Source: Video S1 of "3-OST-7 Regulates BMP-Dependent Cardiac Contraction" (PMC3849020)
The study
The authors use morpholinos in zebrafish embryos to lower the level of 3-OST-7, an enzyme that adds a rare sulfate modification to the sugar chains of heparan sulfate proteoglycans at the cell surface and in the extracellular matrix. They test what this enzyme does in heart development and function.

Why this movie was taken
It is the control recording, to be compared with a similar recording of a morpholino-injected embryo. It shows the heart of a living, uninjected, wild-type Tg(cmlc2:gfp) embryo at 48 hours post fertilization, in lateral view. The cmlc2 promoter drives GFP in the heart muscle (myocardium), so bright areas (shown in grey scale) are GFP-labelled myocardium. There is a single panel. The caption says the ventricle is on the left and the atrium on the right; it does not name other structures, such as the bright ring near the centre. Frame interval, total duration and scale are not stated, and no clock or scale bar is seen in the first and last frames.

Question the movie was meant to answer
How do the walls of the ventricle and of the atrium behave over time in a control embryo at this stage?

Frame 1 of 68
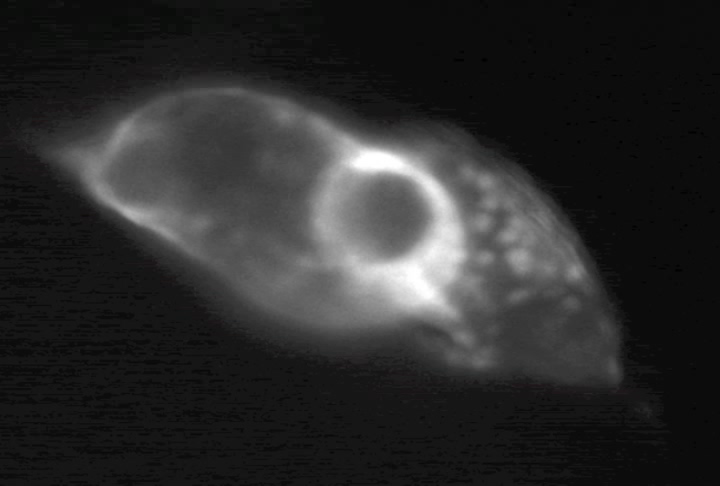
The zebrafish heart at 48 hours is a looped tube with two chambers. Blood enters the atrium, passes through the atrioventricular canal into the ventricle, and leaves by the outflow tract. At this stage the walls are a thin myocardium, about one cell thick in most places, around an endocardial lining, with extracellular matrix between them. From other work, pacemaker cells at the venous pole start each beat; excitation crosses the atrium, slows at the canal, then sweeps the ventricle, so the chambers contract in turn. Calcium release drives actomyosin shortening in the sarcomeres. The cmlc2 reporter marks cardiomyocytes, so it shows wall position and shape, not calcium or blood. This control sets the normal wall motion against which loss of 3-OST-7 will be judged.

Here the ventricle appears expanded, its thin wall bowed around a wide, dim lumen and tapering at the far end, probably toward the outflow tract. This suggests filling, near diastole, but one frame cannot establish the phase. Across the atrial wall, separate bright spots are probably individual cardiomyocytes seen face-on. The ring between the chambers is probably the canal's myocardium seen nearly end-on, brightened by wall tissue stacked along the line of sight; an overlapping fold of the looped heart is also possible.

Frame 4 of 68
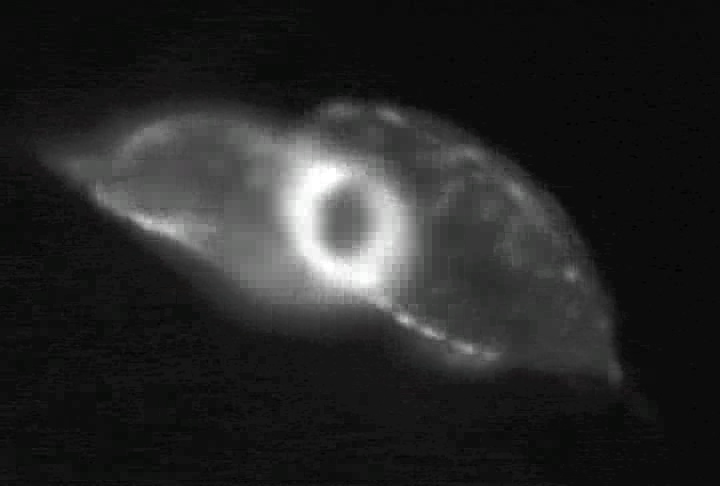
The ventricle has gone into systole while the atrium relaxes and refills, so frame 1 was near the end of ventricular filling with the atrium contracted. The ring narrows first, while the ventricle is still broad; the ventricular walls then draw together. That order fits excitation crossing the canal before the ventricle and strengthens the reading of the ring as canal myocardium. Its opening shrinks to an oval and its wall thickens and brightens, as expected when shortening cardiomyocytes pack more GFP into less area. At 48 hours there are no mature valve leaflets, so this squeeze probably presses the endocardial lining and matrix together to limit backflow, although blood is not visible.

The canal also shifts toward the ventricle, probably pulled by ventricular shortening, which would help stretch the atrium. The atrium bulges beside the canal, its crowded bright spots spread and fade, and its lower wall becomes a thin line, consistent with cardiomyocytes that were bunched in contraction now being stretched flat.

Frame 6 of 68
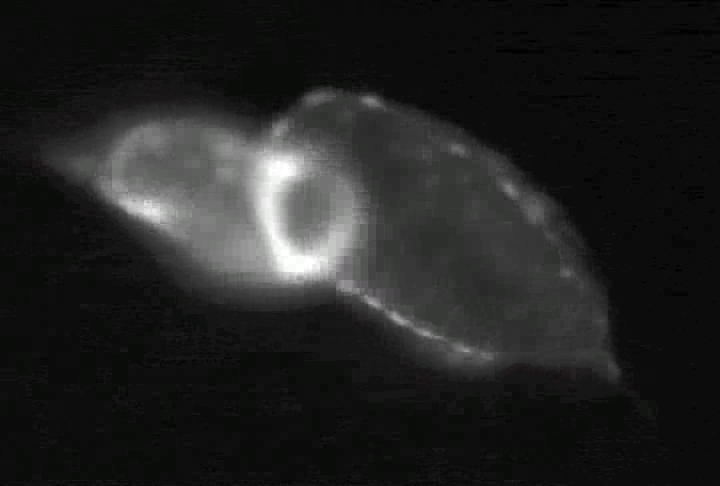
The ventricle is near the end of systole and the atrium near full filling. The ventricle shortens along its length as well as across: its outflow end rounds up and draws inward while the canal keeps travelling toward it. Its face brightens as contracting cardiomyocytes thicken and overlap, probably around a much smaller lumen.

The atrium's venous end barely moves, so the canal's displacement lengthens the chamber. The atrial wall now bulges beside and over the canal, its lower wall extends as a thin line, and most face-on spots have faded, leaving bright cells mainly along the outer edge. This supports ventricular pull as an aid to atrial filling, with venous inflow probably supplying the volume.

The canal ring stays bright on its ventricular side but thins and dims on its atrial side, and its opening no longer narrows. Its atrial-side cardiomyocytes may be relaxing first, having been excited earlier, but tilting of the ring as it is pulled could look the same.

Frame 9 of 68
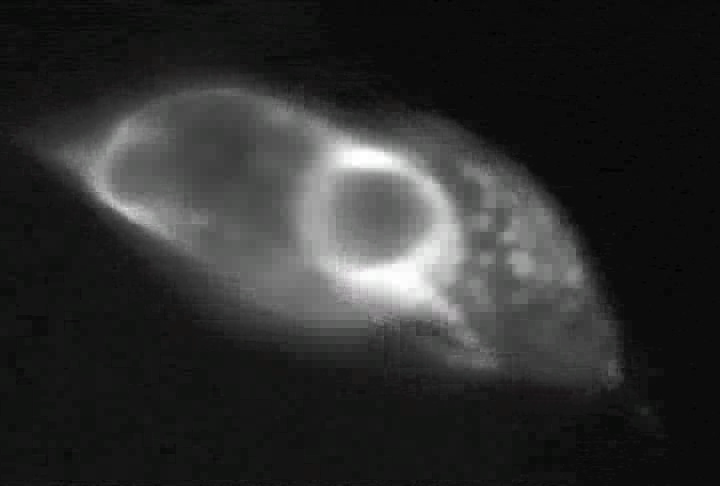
The atrium has now contracted and the ventricle has refilled, reversing the previous half-cycle. After a brief pause with almost no wall motion, atrial contraction begins near the venous end: the outer wall there draws inward and face-on cardiomyocytes brighten, while the wall beside the canal still bulges. The ventricle is still short, but its upper wall is already moving outward, so it is probably relaxing before the main transfer. The venous-first order supports excitation starting at that pole, although calcium is not reported here.

The larger movement follows quickly. The canal swings toward the atrium, the ventricle lengthens and broadens, and its face dims as relaxed cardiomyocytes spread around a larger lumen. Atrial shortening probably pulls the canal and drives blood through it; its opening is now wide and round, as expected for relaxed canal muscle.

The ring's atrial side fades before ventricular filling, then becomes brighter than its ventricular side. The brightness thus favours the contracting chamber's side, perhaps because wall tissue bunches there, but tilting of the ring remains possible.

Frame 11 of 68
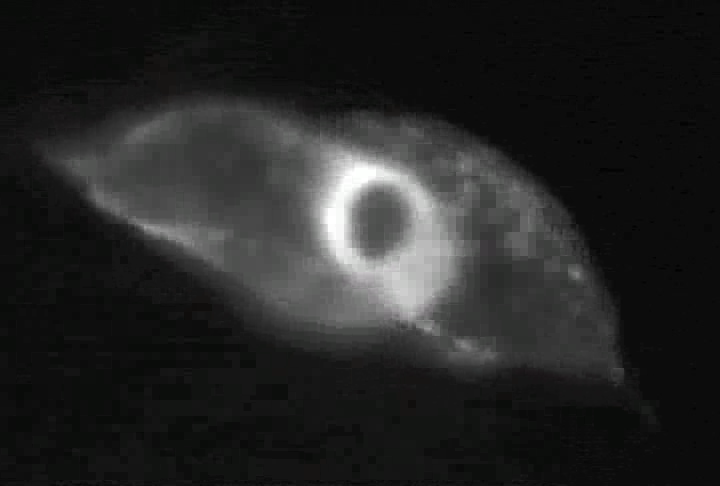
The next beat is passing from atrium to ventricle: the ventricle finishes filling, the canal constricts, the atrium relaxes and ventricular systole begins. The canal opening shrinks sharply while the ventricle is still broad. Most of the upper ventricular wall's flattening comes afterward, as the outflow end draws inward with much of the lumen remaining. This repeats the order of the first beat, supporting regular conduction through the canal, although electrical delay is not measured here.

The opening loses its two sides in turn: its ventricular edge first moves toward the atrium while the atrial edge stays put, then the atrial edge moves in. The canal therefore swings out and back, and its small net shift does not exclude pull. Active constriction by its muscle is probable, but recoil from the wide opening of atrial emptying could start the closure.

Brightness moves from the canal's atrial side to its ventricular side before much ventricular shortening, as a contraction wave crossing the canal might produce; tilting could still contribute.

Atrial cardiomyocytes lose their crowded, bright appearance, and the wall beside the canal begins to bulge. Relaxation probably starts this refilling, before ventricular pull becomes strong.

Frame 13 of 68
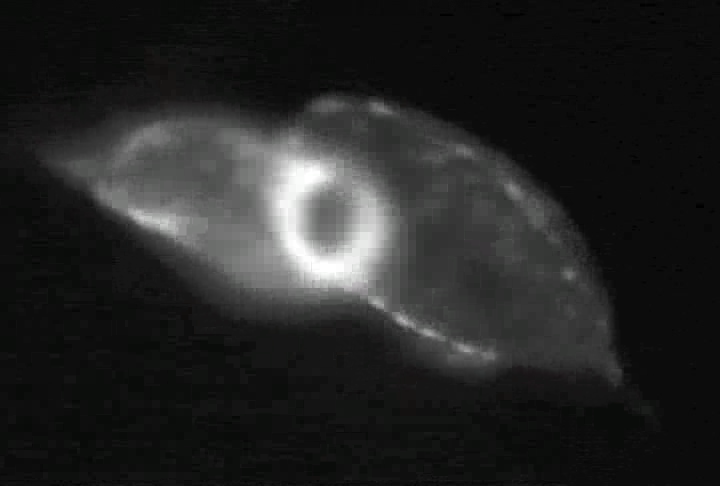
The ventricle is now in mid-systole, and its shortening is coupled to atrial refilling much as in the first beat. The ventricular walls draw together from above and below, and the wall near the outflow brightens as its cardiomyocytes probably thicken and bunch. The outflow tip and the atrium's venous end stay nearly fixed, so the shortening ventricle carries the canal toward the outflow and lengthens the atrium.

The atrial wall balloons beside the canal early in this travel, while the ventricle is still fairly broad, and then stretches further. Its face-on cardiomyocytes spread and dim, and its lower wall pulls out into a thin line. Relaxation plus ventricular pull fits this, with venous inflow probably supplying the volume.

The canal opening narrows only modestly now. The diffuse tissue on its atrial side gathers into a thick, more evenly bright ring. This weakens my reading of the brightness shift as a contraction wave: reorientation of the canal collar probably contributes, alongside muscle shortening.

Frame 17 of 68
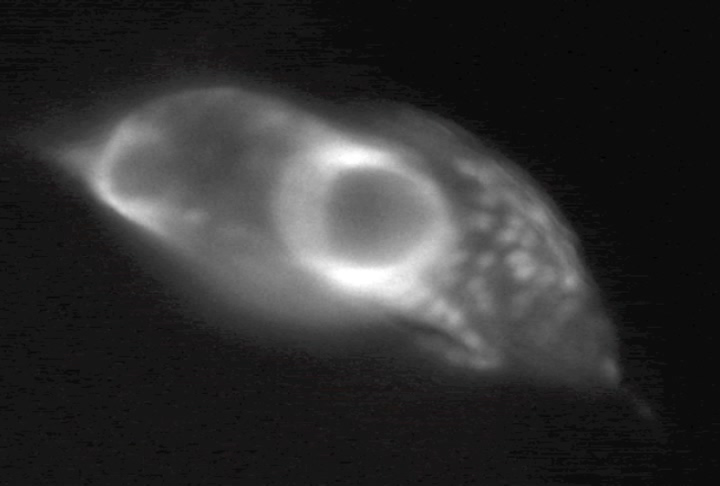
The heart completes ventricular systole and starts another round of atrial emptying and ventricular filling. The ventricle first finishes shortening, drawing the canal toward the outflow and stretching the atrium to its fullest. The outer atrial wall then pulls inward near the venous end while the wall beside the canal still bulges and the ventricle stays short, repeating the venous-first onset of the previous beat.

The canal opening begins to widen slightly while the ventricle is still small, and widens further as the ventricle starts to broaden. Its muscle probably relaxes early, although tilting and the fading atrial rim could exaggerate this. Most of the widening comes in the fastest step, as atrial cardiomyocytes crowd into bright spots, the canal swings toward the atrium, and the ventricle expands and dims. Atrial shortening probably drives blood into it and may stretch the canal open.

The ring is now brightest where its collar meets the upper and lower walls, rather than on its atrial side. This weakens my idea that brightness tracks the contracting chamber and favours geometry. The heart is close to its state in frames 1 and 9, but caught slightly earlier in filling, suggesting a regular beat slightly longer than eight frames.

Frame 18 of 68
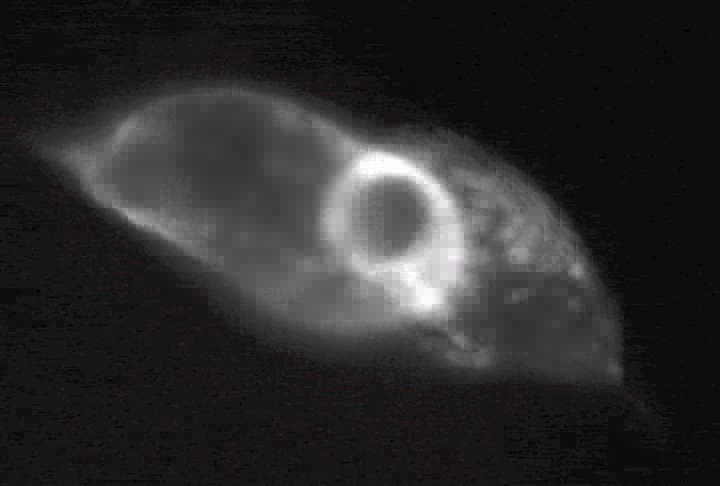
The atrium is finishing its contraction and the ventricle is topping off its filling, while the canal is already closing for the next ventricular beat. The atrial wall beside the canal, the last part to bulge, has drawn inward, and the canal has moved a little further toward the atrium. The ventricle lengthens behind it and its face and outflow end dim, consistent with relaxed cardiomyocytes stretched thin near end-diastole.

The canal opening shrinks before the ventricular walls come inward. Its ventricular edge moves toward the atrium and its upper and lower margins close in, while its atrial edge does not move inward at all; the ring becomes more compact and brighter. Active shortening of canal muscle fits this better than ventricular pull, which would drag it the other way. Elastic recoil after being stretched open by atrial emptying would look similar, and tilting could add to it.

Face-on cardiomyocytes near the venous end have faded while those nearer the outer wall remain bright. The venous end may be relaxing first, as a travelling wave predicts, but compression could also erase faint spots here.

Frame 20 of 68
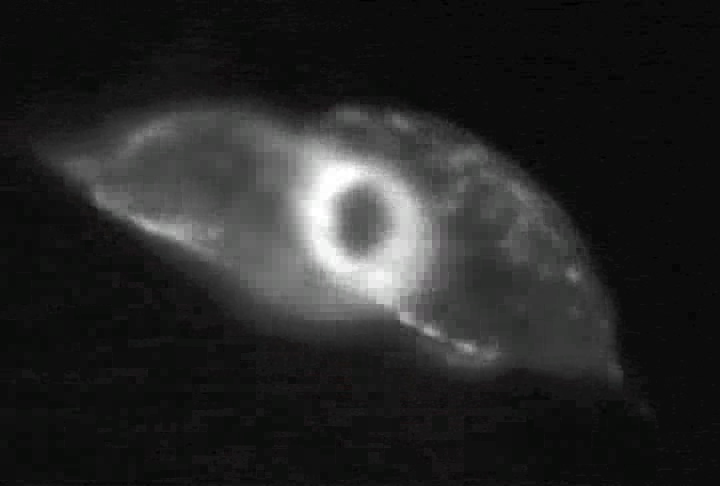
The heart starts its next ventricular systole as the canal continues to close and the atrium switches to refilling. The canal opening first narrows because its atrial edge comes in while its ventricular edge stays almost in place. The upper ventricular wall is already descending along its length in the same step; the canal travels clearly toward the ventricle only afterward, when the ventricular face and the lower wall near the outflow brighten. The opening was already reduced before this descent, so canal closure still leads, but it overlaps early ventricular systole. This third repeat of the sequence fits regular conduction through the canal.

The opening loses more width along the heart's long axis than across it, turning from round to oval. A ring of muscle shortening evenly should stay round, so tilting or uneven squeezing probably adds to active constriction.

Atrial face-on cardiomyocytes fade before the canal is pulled far, supporting relaxation as the start of refilling. The wall then bulges above the canal, carrying bright cells at its edge, and the folded lower wall straightens into a thin line as the chamber is stretched.

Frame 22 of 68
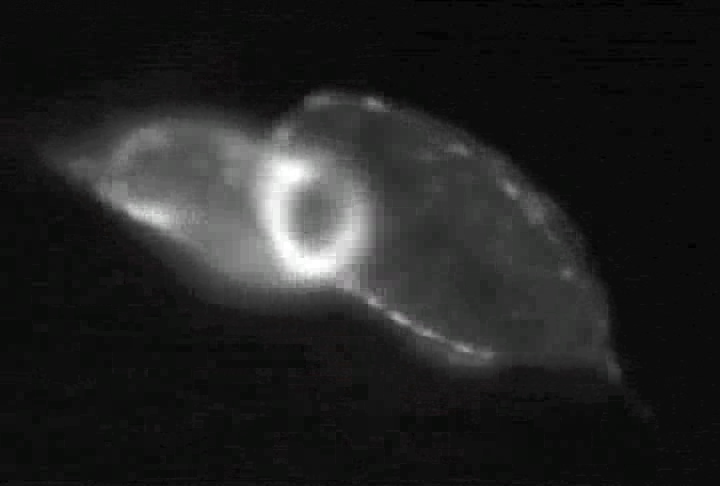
The ventricle passes through mid to late systole, and its shortening draws the atrium out to nearly full size. The canal travels toward the outflow at a steady pace while the outflow tip and venous end hardly move, so the ventricle loses length as the atrium gains it. The ventricular walls also come together from above and below, and the lower wall near the outflow brightens as its cardiomyocytes probably thicken and bunch.

Most face-on atrial cardiomyocytes fade as the relaxed wall stretches, and the upper wall balloons over the canal, leaving a notch against the ventricle. The lower wall lengthens only at its canal end, into a beaded line that is probably cardiomyocytes seen edge-on. The bright tissue where it joined the ring thins as the line extends, so bunched wall probably unfolds as well as stretches.

The canal opening now barely narrows, while the ring's upper atrial side fades; early relaxation or tilting could explain this.

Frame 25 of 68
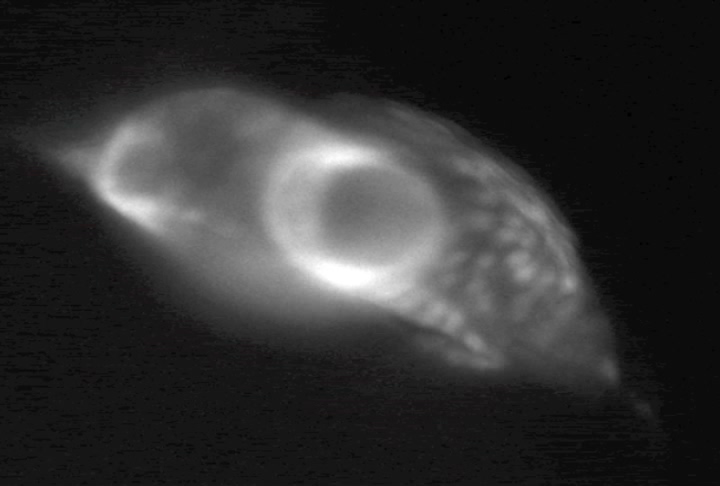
The ventricle finishes systole, and the next atrial contraction then refills it. At first the ventricle stays small and the canal creeps only slightly toward the outflow, so shortening is ending. Meanwhile the ring's atrial side fades and its opening widens a little. Because this precedes ventricular expansion and involves little canal travel, early relaxation of canal muscle is favoured over simple pull, though tilting remains possible. It would open the path before the atrium pushes blood through.

Near the venous end, the atrial wall then draws in slightly and brightens while the rest of the chamber is still distended, a third venous-first onset. Within the next single frame step, the atrium shortens, the canal swings toward it and opens widest, and the ventricle broadens and dims but has not finished lengthening. Face-on atrial cardiomyocytes crowd into view, although a sharper image exaggerates their sudden appearance.

The heart is again in the emptying stroke of frame 17, caught slightly earlier, and is less filled than in frames 1 and 9. Frames eight apart therefore fall progressively earlier in the beat, as expected for a regular beat slightly longer than eight frames. The emptying stroke is too fast to resolve its internal order here.

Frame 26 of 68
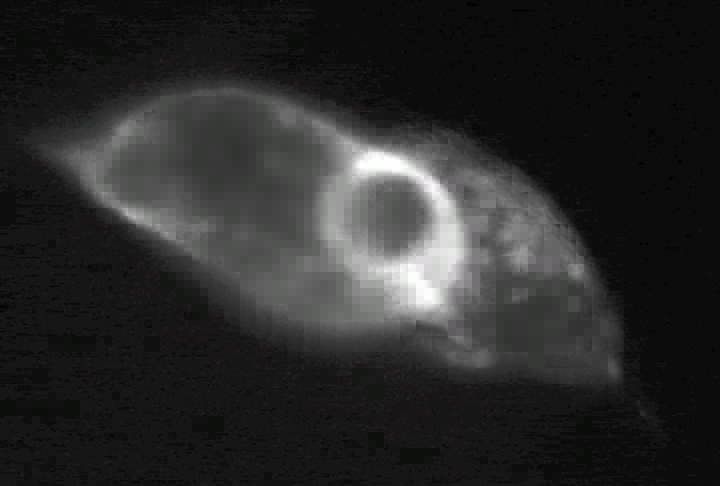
The atrium finishes emptying and the ventricle reaches near full filling, while the canal already begins to narrow for the next beat. The last bulge of atrial wall, above the canal, has drawn inward, and the beaded lower wall has shortened, probably folding into the bright patch where it joins the ring. The canal moves further toward the atrium and the ventricle lengthens. The ventricle's face dims and its lower wall thins toward the outflow, as expected when relaxed cardiomyocytes are stretched around a larger lumen.

The canal opening shrinks before ventricular systole, and the collar's ventricular edge moves further toward the atrium than its atrial edge. This repeats frame 18 one beat later and fits active canal constriction, though recoil after the wide opening of atrial emptying and tilting may contribute. The ring's atrial side brightens, probably from wall bunching there. Compression prevents judging whether the venous end relaxes first.

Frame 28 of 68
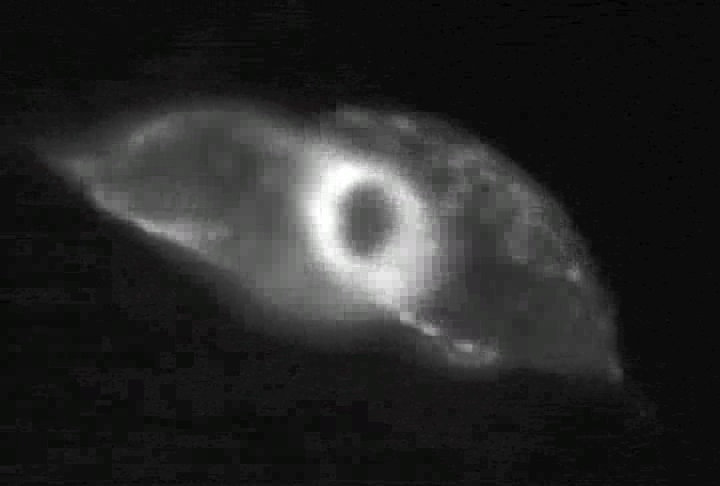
The heart begins its fourth recorded ventricular systole, with canal closure again ahead of most ventricular shortening and the atrium switching to refilling. In the first step the canal opening becomes oval because its atrial edge comes in while its ventricular edge hardly moves; the upper ventricular wall is already descending along its length. The canal then travels toward the outflow as the upper wall drops further and the face brightens, probably because shortening cardiomyocytes thicken and overlap. The lumen is still broad, so most ejection lies ahead.

The collar's ventricular side brightens sharply before that travel, while its atrial side spreads into a dimmer, wider band. Bunching of contracting canal muscle fits the bright side, but the broadened band suggests that the collar also tilts, so both probably contribute.

Face-on atrial cardiomyocytes begin fading before the canal is pulled. The atrial wall then bulges above the canal, and its lower wall unfolds into a beaded line, consistent with relaxation first and ventricular stretch second. The rhythm holds.

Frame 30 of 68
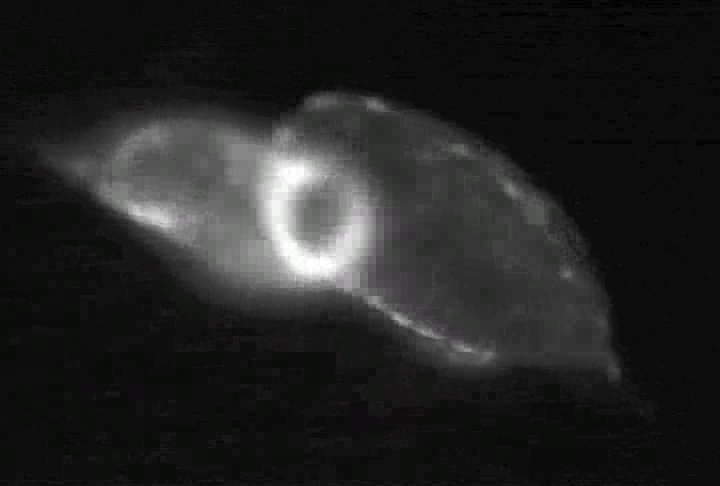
The ventricle is now in mid to late systole, and its shortening again draws the relaxed atrium out to nearly full size. The canal travels by similar amounts in each step, while the outflow tip and venous end hardly move. The ventricle's upper wall drops mainly beside the canal, having already come down over the outflow half, and its face brightens most near the canal, leaving the dim lumen toward the outflow. The lower wall near the outflow shifts inward. The brightening probably reflects cardiomyocytes thickening and overlapping as the approaching canal bunches the wall; with the outflow half already lowered, it is not evidence that contraction runs from canal to outflow.

Most face-on atrial cardiomyocytes fade in the first step, and the wall then balloons above the canal. The lower wall lengthens only at its canal end as the bright patch there thins, again suggesting unfolding of bunched tissue.

The collar becomes more compact from its atrial side, yet its opening barely narrows and turns hazier inside. Tilting and stretch therefore probably explain this phase better than further constriction; early relaxation may contribute to the fading upper atrial side.

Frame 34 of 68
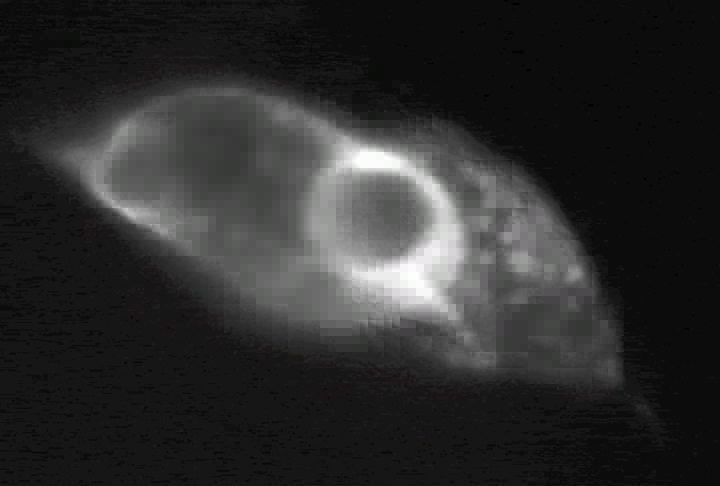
The ventricle ends systole, then atrial contraction refills it, and this time the emptying stroke is caught partway. First the ventricle stays small and the canal's atrial side fades as its opening widens slightly, again suggesting early relaxation of canal muscle.

The outer atrial wall then draws inward, and cardiomyocytes crowd toward the venous end while the wall above the canal still bulges. The lower wall changes from a thin line to closely spaced oblique bands, probably bunching cardiomyocytes or small folds. The canal's atrial edge moves toward the atrium while its ventricular edge stays nearly put, stretching the opening. Atrial pull, entering blood or tilting could each do this. The ventricle has already broadened and dimmed but is still short, so it relaxes and widens before it lengthens.

In the fastest step, the ventricular edge catches up, brightness shifts to the canal's atrial side, the last atrial bulge collapses and the ventricle lengthens.

The heart now resembles frame 1 more than frame 25, being further into filling. Nine frames is slightly longer than one beat, as eight is slightly shorter, so pacing is probably regular.

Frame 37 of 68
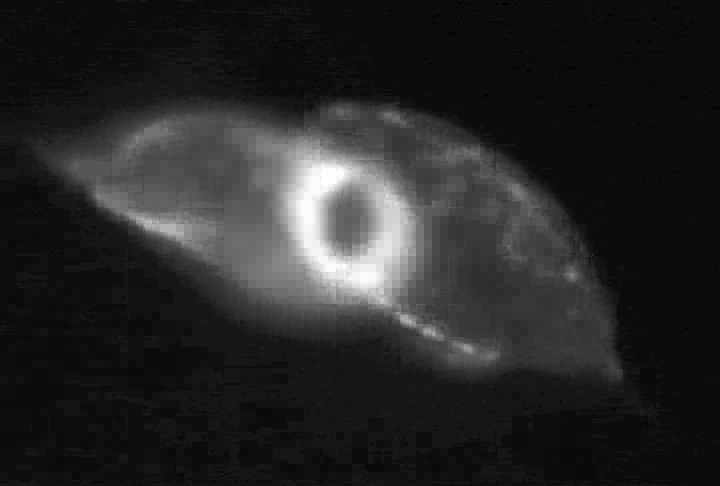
The canal constricts as the ventricle tops off its filling, then the heart's fifth recorded ventricular systole begins and the atrium refills. The opening shrinks most in the first step, staying nearly round while the ventricle remains broad and its outflow end dims. The collar's ventricular edge moves in further than its atrial edge; in the next step the atrial edge closes in instead. As at frames 18 and 26, closure begins before ventricular pull, which favours active shortening of canal muscle or recoil after atrial emptying.

The upper ventricular wall then lowers, the face brightens near the canal, and the canal travels toward the outflow with its opening now oval. The collar's lower atrial side first spreads into a broad, dim patch, then gathers into a compact ring. Tilting probably exposes the collar's face, alongside muscle thickening.

Atrial face-on cardiomyocytes near the venous end fade before this travel, so relaxation again starts refilling. As the canal is pulled away, the wall bulges above it and the lower wall straightens into a beaded line. The sequence stays constant from beat to beat.

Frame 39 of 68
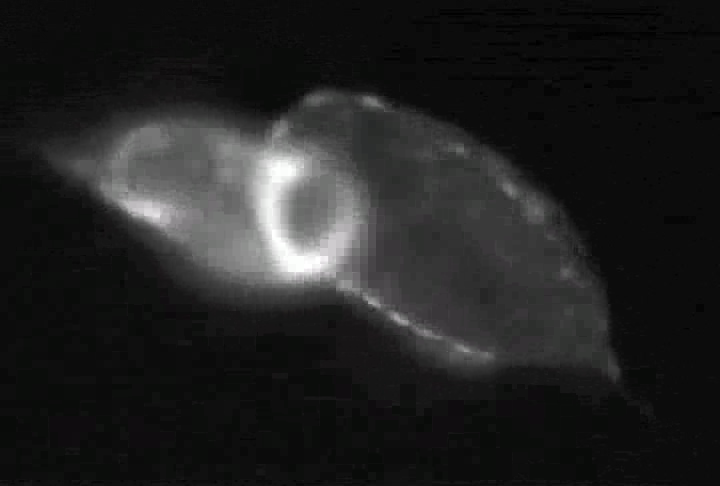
The ventricle moves from mid to late systole, and its shortening draws the relaxed atrium to nearly full size. The canal travels about one and a half times as far toward the outflow in the first step as in the second, so shortening is already slowing; at frame 30 the steps were more alike, probably because the frames sampled a slightly earlier phase. With the outflow tip nearly fixed, the bright lower ventricular wall shifts toward it and the face brightens, consistent with cardiomyocytes thickening and overlapping as the lumen shrinks.

Most remaining face-on atrial cardiomyocytes fade in the first step. The wall then balloons over the canal, deepening the notch against the ventricle, while the lower beaded line extends at its canal end, as ventricular pull predicts.

The canal opening barely changes width but turns hazier, and the collar's upper atrial side fades while its ventricular side stays bright. Active constriction has therefore probably ended; early atrial-side relaxation or tilting could explain the fading.

